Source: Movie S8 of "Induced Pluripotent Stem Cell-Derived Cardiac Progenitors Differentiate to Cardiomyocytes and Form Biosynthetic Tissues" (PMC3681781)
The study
The authors reprogram mouse embryonic fibroblasts into induced pluripotent stem (iPS) cells, select Nkx2-5(+) cardiac progenitors from them with puromycin, and culture these in a fibrin/Matrigel hydrogel in moulds with hexagonal posts to make three-dimensional tissue patches. They then test the structure and electrical function of the patches.

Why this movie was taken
It is part of the functional test of the patches. A patch was taken out of its mould, loaded with the calcium dye Rhod2-AM and stimulated with a point electrode; the methods give 2 Hz. Signals were recorded at 1000 Hz with a 504-element photodiode array through a 4× objective. Single panel, false colour: blue is low intracellular calcium, red is high. The patches have pores where the posts stood; the paper does not say whether the black gaps in the map are these pores. The printed clock is in seconds, from 0.000 to 1.919 s. No scale bar.

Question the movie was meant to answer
How does intracellular calcium behave over time and across the patch when the tissue is electrically stimulated?

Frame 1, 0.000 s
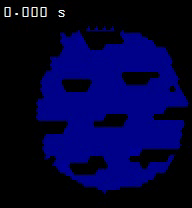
The iPS-derived cardiomyocytes in this patch are at rest between beats: Rhod-2, which fluoresces more when it binds calcium, reads uniformly at the low end of its scale across the tissue, with no region already active. The cells were selected for Nkx2-5 and set in a fibrin/Matrigel gel, where they should form a continuous excitable sheet. The signal-free gaps inside the map could be the pores left by the posts, or simply places without usable signal; if they are pores, excitation must travel around them through the tissue bridges.

In cardiac muscle generally, a depolarised cell opens L-type calcium channels, and the entering calcium triggers further release from the sarcoplasmic reticulum through ryanodine receptors, driving contraction. SERCA and the sodium-calcium exchanger then clear the calcium, while current through gap junctions excites the neighbouring cells. How much these young cells rely on stored calcium is not shown here.

The point stimulus therefore tests whether one local excitation can recruit the whole patch, and whether every region then recovers before the next pulse, due about every 0.5 s at 2 Hz. The even baseline suggests diastole, though the map is probably scaled to each site's own signal, so it cannot show that absolute resting calcium is equal everywhere.

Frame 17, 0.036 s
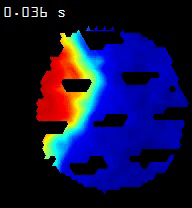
The point stimulus has probably captured: cardiomyocytes at one margin are firing, and excitation is spreading inward from them. Rhod-2 calcium starts rising there by 0.016 s and is near the top of its scale by 0.036 s, when the leading edge has crossed roughly two-fifths of the patch. The far side remains at rest. A continuous front over tissue this large, in about 20 ms, fits action potentials passing through gap junctions, each cell then raising its own calcium; calcium diffusing between cells would be far too slow. The cells behind the front have not begun to recover, so they are probably still refractory, which would keep the wave moving one way.

The front passes both sides of the first enclosed gap and is furthest ahead just beyond it, with no lag in its lee. Below the marginal notch, the outer edge activates before the interior, so excitation probably arrived through tissue near or outside the map's border. Both patterns weaken the idea that these gaps are blocking pores, though interpolation between detectors could hide a short delay.

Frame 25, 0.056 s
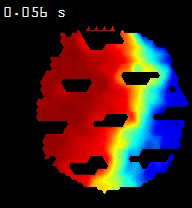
The excitation is being passed on through the patch at a nearly constant pace, which suggests similar coupling and excitability along its path. In 20 ms the calcium front crosses roughly another third of the patch's width, in two comparable 10 ms steps, leaving only the far margin mostly at rest. The edge below the marginal notch still trails, but it advances about as far as the middle, so it probably inherited its late start rather than conducting slowly.

Behind the leading edge, each region takes about 15 to 18 ms to climb from near rest to near its maximum, consistent with voltage-triggered calcium entry and release, though neighbouring detectors blended together could stretch the rise a little. Calcium stays high even where it rose first, with no recovery visible yet.

Cells at the far end of the central gap rise ahead of their neighbours, again without a conduction shadow. The next gap is less clear: calcium rises late just before and beside it, yet the leading edge is already beyond it. That could be locally slower activation or poor signal at the gap's border.

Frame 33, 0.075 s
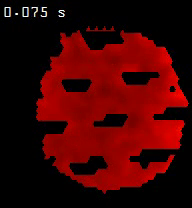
The excitation has now recruited the whole mapped patch: by 0.075 s calcium is near the top of its scale everywhere, so no mapped region failed to respond. The far margin is at mid-rise at 0.066 s and almost at its maximum 9 ms later. Cells across that last strip rise nearly together, rather than in the clear sequence seen further back. Conduction may speed up at a free edge, where cells have no resting neighbours left to charge, though sparse detectors and interpolation could give the same look.

Calcium at the first-activated margin has slipped slightly below its peak, while the middle is at its highest and the far edge still just short. This small gradient probably means SERCA and sodium-calcium exchange are starting to outpace calcium entry and release where the beat began. Because each transient outlasts the crossing time, all regions hold high calcium together, which would favour near-synchronous contraction. Tissue beside the late-rising gap has caught up, so any slowing there was brief and did not block conduction.

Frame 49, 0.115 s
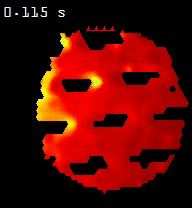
The cardiomyocytes that fired first are now clearly lowering their calcium, while most of the patch stays high. The far edge tops out by about 0.085 s, so the whole sheet is briefly near its peak together. The first-activated margin then falls visibly from 0.095 s, reaching roughly two-thirds of its scale by 0.115 s; this supports the earlier reading that its small dip was the start of recovery. Decay is much slower than the rise of about 15 to 18 ms, probably because SERCA and sodium-calcium exchange remove calcium gradually, though dye unbinding may also slow the signal.

Recovery broadly follows activation: the late-starting edge below the notch also falls later. But cells just beyond the first enclosed gap and at the notch's inner tip drop as early as the margin, ahead of tissue nearer the margin that still reads high. Their transients may be shorter, perhaps from briefer action potentials or faster clearance. Because both spots border gaps, contraction moving tissue edges across detectors, or weak signal there, could also explain them.

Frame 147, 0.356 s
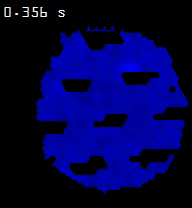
The cardiomyocytes complete relaxation across almost the whole patch and return to diastole well before the next pulse, due near 0.5 s. Calcium falls steeply: it averages about half-scale by 0.154 s, is low nearly everywhere by 0.193 s and is almost even by 0.233 s. Only a faint decline follows to 0.356 s, probably because SERCA and sodium-calcium exchange slow as little calcium remains.

The first-activated margin leads recovery and the far margin trails by a few tens of milliseconds, much like the activation delay. Regional transients therefore last about equally long, and nothing suggests re-entry. One exception is a small spot on the second gap's border, which rises a little from about 0.32 s, peaks near 0.341 s at roughly an eighth of its scale, and still reads above its surroundings at 0.356 s. Nothing spreads from it. Weak local calcium release is possible, but one detector's artefact or a moving tissue edge would look the same.

Recovery is patchier than activation. At the first and central gaps, cells at the far end recover early, while those at the near end stay high longer. This opposite pairing makes contraction shifting the tissue edges likelier than the shorter transients I suggested earlier, though real local differences in clearance remain possible.

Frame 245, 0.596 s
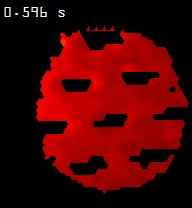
The cardiomyocytes have recovered enough to respond to a second pulse: after a diastole in which no wave starts, the same margin fires again. The faint local signal beside the second gap simply fades to near its surroundings by about 0.45 s. Calcium at the margin is at mid-rise by 0.518 s, about three-quarters of the mapped tissue is past mid-rise at 0.557 s, and every mapped region is near its maximum by 0.596 s. This follows the first beat by about 0.5 s, as expected for 2 Hz pacing. It strengthens the case for capture, although a regular pacemaker at that margin is not excluded.

The route and pace also repeat: tissue below the notch trails again, and cells beyond the central gap again lead. These are therefore stable features of the patch or its map, not chance variation. The similar peaks suggest that calcium stores and channels had recovered, if scaling spans both beats. Recovery is just beginning at the first-activated margin, beyond the first gap and at the notch tip, as before, which does not separate motion from faster local clearance.

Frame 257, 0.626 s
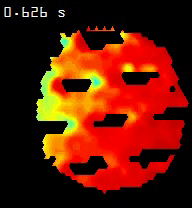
The cardiomyocytes are relaxing from the second beat in the same order as the first, so the beginning of recovery is reproducible at this pacing rate. Calcium at the first-activated margin slips only slightly until about 0.606 s, then drops faster to roughly half-scale by 0.626 s, while the far half stays near its peak. This accelerating fall probably means calcium entry and release are shutting off, leaving SERCA and sodium-calcium exchange to dominate. Tissue below the notch follows about 10 ms later, matching its late activation.

The spots beyond the first gap and at the notch tip now read as low as the margin or lower, although they fired after it, while the near end of the first gap stays high. The spot at the central gap's far end starts falling later, by about 0.616 to 0.621 s, in activation order. The second gap recovers early along one side rather than at its far end, so contraction could explain the pattern only if tissue moves in different directions locally. Faster local clearance remains possible.

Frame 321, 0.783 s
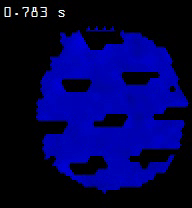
The cardiomyocytes finish relaxing from the second beat and return to diastole about 0.2 s before the next pulse is due, near 1.0 s. Most of the patch drops from near its peak at 0.626 s to about half-scale by 0.655 s, then more slowly to low levels by 0.705 s and near-evenness by 0.734 s; only a faint decline follows. That slowing fits SERCA and sodium-calcium exchange having less calcium to move. The first-activated margin again leads and the far margin trails.

This timing matches the first beat shifted by about 0.5 s. With no obvious build-up of diastolic calcium or beat-to-beat alternation, these cells probably remove about what they admit and release at 2 Hz, although two beats are few.

The early-recovering spots beside the gaps stay lowest through 0.675 s, then blend into their surroundings without a visible undershoot. Fainter low spots also appear in tissue away from the gaps, so edge motion alone is a less complete explanation; uneven clearance or noise may contribute.

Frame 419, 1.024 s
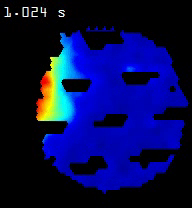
The cardiomyocytes stay in diastole for roughly a quarter of a second, then fire a third beat from the same margin. Calcium remains low and nearly even through 0.985 s. Around 0.793 s the whole map dips by about 3 to 4% of scale and returns within about 40 ms; because every region does this together, it is more likely illumination or movement than calcium. By 1.024 s calcium is near its maximum in the outermost cells and graded down to rest about a quarter of the way across. This matches the first beat about 1.0 s earlier, so regular 2 Hz capture remains the best explanation.

The early front is broad and roughly parallel to the margin, highest along its middle and later toward both ends, so the earliest site probably lies at or just outside the mapped edge there. Below the notch, only the outermost cells are beginning to rise, again supporting activation by a route around the notch's outer side.

The spot beside the second gap that rose alone near 0.341 s does so again, and this time before the margin fires. It starts to climb from about 0.99 s and levels off near 15% of scale by 1.014 s, far ahead of the front, so the front cannot have excited it. Local early release, poor signal or tissue motion at that border could each produce this.

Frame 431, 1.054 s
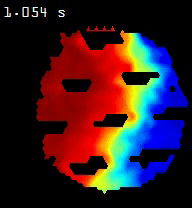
The third excitation crosses the patch by the same route and at nearly the same pace as the first. By 1.054 s calcium has risen over about two-thirds of the tissue, matching the first beat 1.0 s earlier, so conduction shows no obvious fatigue at this rate. The mid-rise contour advances in roughly even 5 ms steps through the middle, while cells behind it hold high calcium, as expected for gap-junction-coupled cells firing in sequence.

Below the notch, calcium rises at the outer edge before the interior. This activity joins excitation arriving past the notch tip by about 1.034 s, forming one slanted front whose lower end still trails.

The small early spot beside the second gap stays faint until the front nears and starts no wave of its own. That argues against an ectopic pacemaker and makes a border artefact likelier, though weak local release remains possible. Cells at the far ends of the central and lower gaps again lead, while those on the second gap's near side lag.

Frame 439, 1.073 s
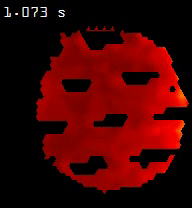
The cardiomyocytes complete a third full recruitment: excitation crosses the remaining third in about 19 ms, leaving calcium near its maximum everywhere except a slightly lower rim at the far margin, as in the first beat. The calcium gradient flattens over the last strip, especially in its lower half, where a wide area rises together. Cells near a free edge have fewer resting neighbours to charge, so conduction may quicken there, though interpolation could add to this.

The trailing lower end catches up: tissue beyond the lower marginal gap rises before the pointed far tip, which fires among the last. Excitation probably reached it along the outer edge or outside the map. A small pocket between the two far marginal gaps stays behind its surroundings from 1.059 to 1.068 s, then nearly catches up, suggesting weaker local coupling or poor border signal. Calcium at the first-activated margin is already slipping, so recovery begins on schedule.

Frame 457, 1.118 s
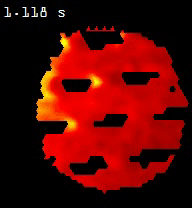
The cardiomyocytes pass from full recruitment into their third recovery: the far margin reaches its peak by about 1.08 to 1.09 s, including the lagging pocket between the far gaps, so that pocket was delayed but not blocked. The whole sheet is briefly near its maximum together, then calcium at the first-activated margin slips from about 1.098 s and falls to roughly three-quarters of its scale by 1.118 s, while the far half stays high. The margin runs about 5 to 8 ms behind its first-beat schedule. The switch from calcium release to net removal, probably by SERCA and sodium-calcium exchange, therefore comes at nearly the same time, perhaps a little later.

The tissue just beyond the first gap again declines alongside the margin despite firing later, and the notch tip soon follows. The margin's upper tip also falls ahead of adjoining edge tissue, while the near side of the first gap stays high. Three repeats make random noise unlikely for the main spots, but contraction would repeat just as faithfully as locally faster clearance.

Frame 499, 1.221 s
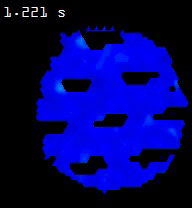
The cardiomyocytes clear most of their third calcium load before the next pulse, due near 1.5 s, but more slowly than before. Mean calcium falls to about half-scale by roughly 1.17 s, around 120 ms after activation rather than 110 ms, and is still near a quarter of scale at 1.206 s. The slowing is greatest around the first gap near the first-activated margin and slight on the far side. SERCA and sodium-calcium exchange could be lagging, or calcium release lasting longer; movement could also distort the decay. The first-activated margin leads and the far margin trails until about 1.186 s, when the gradient has largely gone. Signal then halves nearly everywhere at once between 1.211 and 1.221 s, an abruptness that may not be calcium removal alone.

The last faint calcium signals lie mainly on the sides of gaps facing the first-activated margin, including the inner tip of the upper far gap. Tissue on the opposite sides of several gaps falls early. This shared polarity fits contraction displacing edges in largely one direction, so my earlier demand for differing local directions was too strong; the early strip along the second gap remains an exception. Faint residues also persist away from gaps, so uneven clearance or noise probably contributes.

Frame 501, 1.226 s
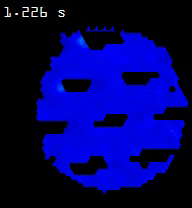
The cardiomyocytes are finishing diastolic calcium removal, and little changes in these 5 ms. The faint residues beside the central and lower gaps, at the inner tip of the upper far gap and in open tissue near the top of the patch fade to near baseline. Clear signal remains only at the near end of the first gap and on the near side of the top gap, both weaker than before, with a trace in the far lobe.

The two strongest remnants lie toward the side that fires first, so their lateness is not inherited from late activation. They could be cells clearing calcium more slowly, with weaker SERCA or sodium-calcium exchange, or gap edges still returning as the tissue relaxes; their shared position on gap edges probably favours motion. The open-tissue residues, which I took as hints of uneven clearance, faded so quickly and were so faint that they are weak evidence for it.

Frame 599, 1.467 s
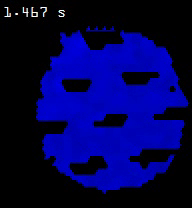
The cardiomyocytes settle into their third diastole and no region starts a wave before the next pulse, due near 1.5 s. The decline is not smooth, however. Just after 1.231 s the signal rises again over nearly the whole map, peaking near 1.245 s about 3% of scale higher on average and most strongly in the half that includes the top and first gaps. Open tissue, the sides of the top and first gaps and the near end of the second gap brighten together, then fade by about 1.28 s. I was therefore too quick to treat the open-tissue residues as finished at 1.226 s.

Because so much of the patch rises together, with no front, spread of excitation does not explain it. A shared movement or illumination change is likelier, and the low reading near 1.226 s may have been partly an undershoot from the same cause; weak release cannot be excluded.

Mean calcium signal then drifts down slowly, probably as SERCA and sodium-calcium exchange clear the last of the load. It settles near 5% of scale, against about 3% and 4% before the second and third beats. That could be slight calcium build-up at 2 Hz, but brief shifts common to the whole map are just as large. The tissue near the top gap stays marginally higher, which could reflect slower clearance or scaling.

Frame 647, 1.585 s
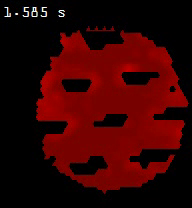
The cardiomyocytes fire a fourth beat from the same margin, about 0.5 s after the third, and recruit the whole patch again. They remain in diastole through 1.506 s, with at most a trace of calcium rise at that margin. By 1.526 s calcium is near its maximum at the middle of the margin; the mid-rise contour is about halfway across by 1.545 s and confined to the far margin by 1.565 s. This route and pace match earlier beats, so excitability and probably gap-junction coupling hold steady at 2 Hz.

Tissue below the notch again starts at its outer edge and trails. The faint early spot seen beside the second gap at 1.024 s is not evident at this phase, further weakening the idea of a fixed local release site.

At 1.585 s the first-activated margin, the tissue beyond the first gap and the notch tip are slipping as net calcium removal begins, while the far edge is still just short of its peak. Calcium near the second gap's near end is also below maximum, but it rose late there, so this could be an incomplete rise or early recovery.

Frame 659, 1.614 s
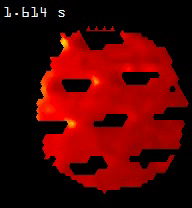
The cardiomyocytes pass from full recruitment into their fourth recovery, but the fall begins later than before. The far margin finishes rising by about 1.590 to 1.594 s. Calcium at the first-activated margin then slips gradually and falls faster after about 1.604 s, yet its rim is still at roughly 85% of scale at 1.614 s, compared with about 80% at the same phase of the third beat and 70% in the first. The far half has only just left its peak. Net removal, probably by SERCA and sodium-calcium exchange, therefore still begins in activation order at 2 Hz, but it starts to win some 10 ms later. Longer action potentials or longer release could hold calcium up, though a drift in the signal's scaling could contribute.

Cells beyond the first gap and at the notch tip again lead, now reading slightly lower than the margin itself, and the very end of the margin's upper tip is low too, while the near side of the first gap stays high. A fourth repeat shows that this pattern is fixed, but still does not separate edge motion from faster local clearance.

Beside the second gap's near end, calcium climbs a little further before declining, so the low reading at 1.585 s was at least partly an unfinished rise. Its upper edge never quite matches its surroundings, perhaps because signal is poor there.

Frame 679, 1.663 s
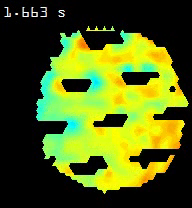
The cardiomyocytes go through the steep part of their fourth recovery, with mean calcium dropping from near its peak to about 60% of scale by 1.663 s. At this phase the first beat had already fallen below half, so the slowing seen in the third beat has gone a little further. The fall begins slowly and is fastest from roughly 1.639 to 1.658 s, then starts to ease. Release has probably ended, so SERCA and sodium-calcium exchange dominate. The first-activated margin is at or just below half-scale while the far margin remains clearly above it, so recovery still follows activation order.

The polarity around the gaps repeats: cells at the far ends of the first gap and notch are lowest, while those on the near sides of the first and top gaps lag. The second gap's near end also falls late. Because it rose late too, its whole transient may be delayed, which contraction alone explains less well.

Open tissue becomes mottled as calcium falls, and many patches persist over 10 to 15 ms. This could reflect uneven clearance, local movement, or scaling and slow noise at individual detectors.

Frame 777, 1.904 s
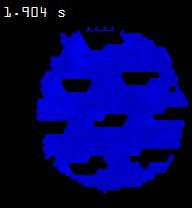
The cardiomyocytes complete their fourth relaxation and return to diastole well before the next pulse, due near 2.0 s, but this is the slowest recovery of the four. Calcium still averages about 30% of scale at 1.703 s and falls to near a tenth only by about 1.77 s, some 50 ms later in its cycle than in the first beat. The delay is largest around the first gap and top gap, where calcium now outlasts that of the far margin, so by about 1.747 s recovery no longer follows activation order. Slower removal by SERCA or sodium-calcium exchange in that region could explain it, but distortion by late movement is not excluded.

One small spot on the second gap's edge does not simply recover late: it falls to about 42% of scale by 1.675 s, climbs again to about 54% by 1.703 s while the surrounding tissue keeps falling, and fades by about 1.80 s. It lies where signal also rose alone near 0.341 s and before the third beat. A local second release is possible, but the irregular timing, the border position and the lack of any spread favour movement or a faulty detector signal.

No wave starts through 1.904 s. The resting signal settles near 6 to 7% of scale, above the roughly 5% before this beat. Calcium may be clearing incompletely at 2 Hz, or the recording may be drifting.

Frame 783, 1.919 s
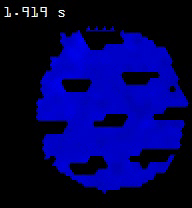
The cardiomyocytes remain in diastole and did not visibly change in these 15 ms: Rhod-2 stays low and nearly even, with only faint flicker and no region starting a beat. The recording ends about 0.1 s before the next pulse would be due, so a fifth response cannot be tested. The tissue between the top gap and the adjacent margin still reads marginally higher, as in the third diastole. That fits slightly slower clearance there or a scaling offset, and nothing spreads from it.

Over four beats, one margin led and the whole mapped patch was recruited each time, so gap-junction conduction probably keeps up with 2 Hz. Clearance is less certain. Calcium fell to a low level after every beat, but the last two recoveries were slower, and the resting signal stepped up from about 3% of scale before the second beat to 6 to 7% now. SERCA and sodium-calcium exchange may be falling slightly behind, or the signal may be drifting; normalised readings cannot decide. With no unpaced period shown, a regular pacemaker at that margin is unlikely but not excluded.

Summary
The patch's cardiomyocytes behave as one coupled excitable sheet. From rest at 0.000 s, one margin starts firing by about 0.016 s. The Rhod-2 calcium rise crosses the tissue in roughly 60 ms and recruits every mapped region by about 0.075 s, far too fast for calcium diffusion. Action potentials passing through gap junctions probably carry the excitation, and each cell then raises its own calcium in about 15 to 18 ms. In human iPS-derived cardiomyocytes both L-type entry and release from stores contribute (PMC3069979); their shares here are not shown.

Recovery at first follows activation order, probably through SERCA and sodium-calcium exchange. In the first beat calcium averages half-scale by about 0.16 s and is nearly even by 0.233 s. Beats repeat near 0.52, 1.02 and 1.52 s with the same origin and route and nearly the same pace. Recovery does not repeat exactly: half-recovery takes about 110 ms after activation in the first two beats and about 120 ms in the last two, and by the end of the fourth it no longer follows activation order. No re-entry or propagated extra beat appears, and the recording ends at rest at 1.919 s.

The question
Calcium rises as a single wave from one margin, stays high across the whole patch briefly, then falls before the next beat, about every 0.5 s. The frames at 0.016 to 0.075 s and 1.024 to 1.073 s show the spread, 0.085 s shows the shared peak, and 0.095 to 0.233 s shows recovery. At 1.054 s about two-thirds of the tissue is active and the far side is still near rest.

The movie answers the timing and spatial pattern clearly, but the whole question only partly. The interval fits 2 Hz capture, but no stimulus mark or unpaced period excludes a regular pacemaker. The signal, probably normalised, cannot give absolute calcium, and without a scale bar speed cannot be measured.

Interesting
First, recovery slows and resting signal rises together. Time from activation to half-recovery goes from about 114 to 138 ms around the first gap but only from 107 to 112 ms at the far margin, and the resting signal steps from about 3 to 4, 5 and then 6 to 7% of scale. Clearance may be falling behind at 2 Hz. Confidence in the timing change is moderate, but low in its cause, because whole-map shifts of about 3% near 0.793 and 1.245 s show that movement or illumination also affects the signal. Test with longer pacing at several rates and a ratiometric dye.

Second, the gaps cast no conduction shadow, and tissue below the notch activates from its outer edge inward. Some gaps may therefore be missing signal over living tissue, with excitation also travelling outside the map. Confidence is moderate. Test by overlaying brightfield images and gap-junction staining, with finer voltage mapping.

Third, tissue beside several gaps recovers early on the sides away from the leading margin and late on the facing sides, in each beat. A spot on the second gap's border is instead erratic, rising alone near 0.341 s, before the third beat from about 0.99 s, and again at 1.703 s during the fourth recovery, without starting a wave. Edge movement or poor signal seems likelier than uneven clearance or local release. Blocking contraction with blebbistatin should abolish a motion effect. In human iPS-derived atrial cardiomyocytes it raised diastolic and systolic calcium but left removal unchanged (PMC13481002), so recovery patterns would be a fairer comparison than resting levels.

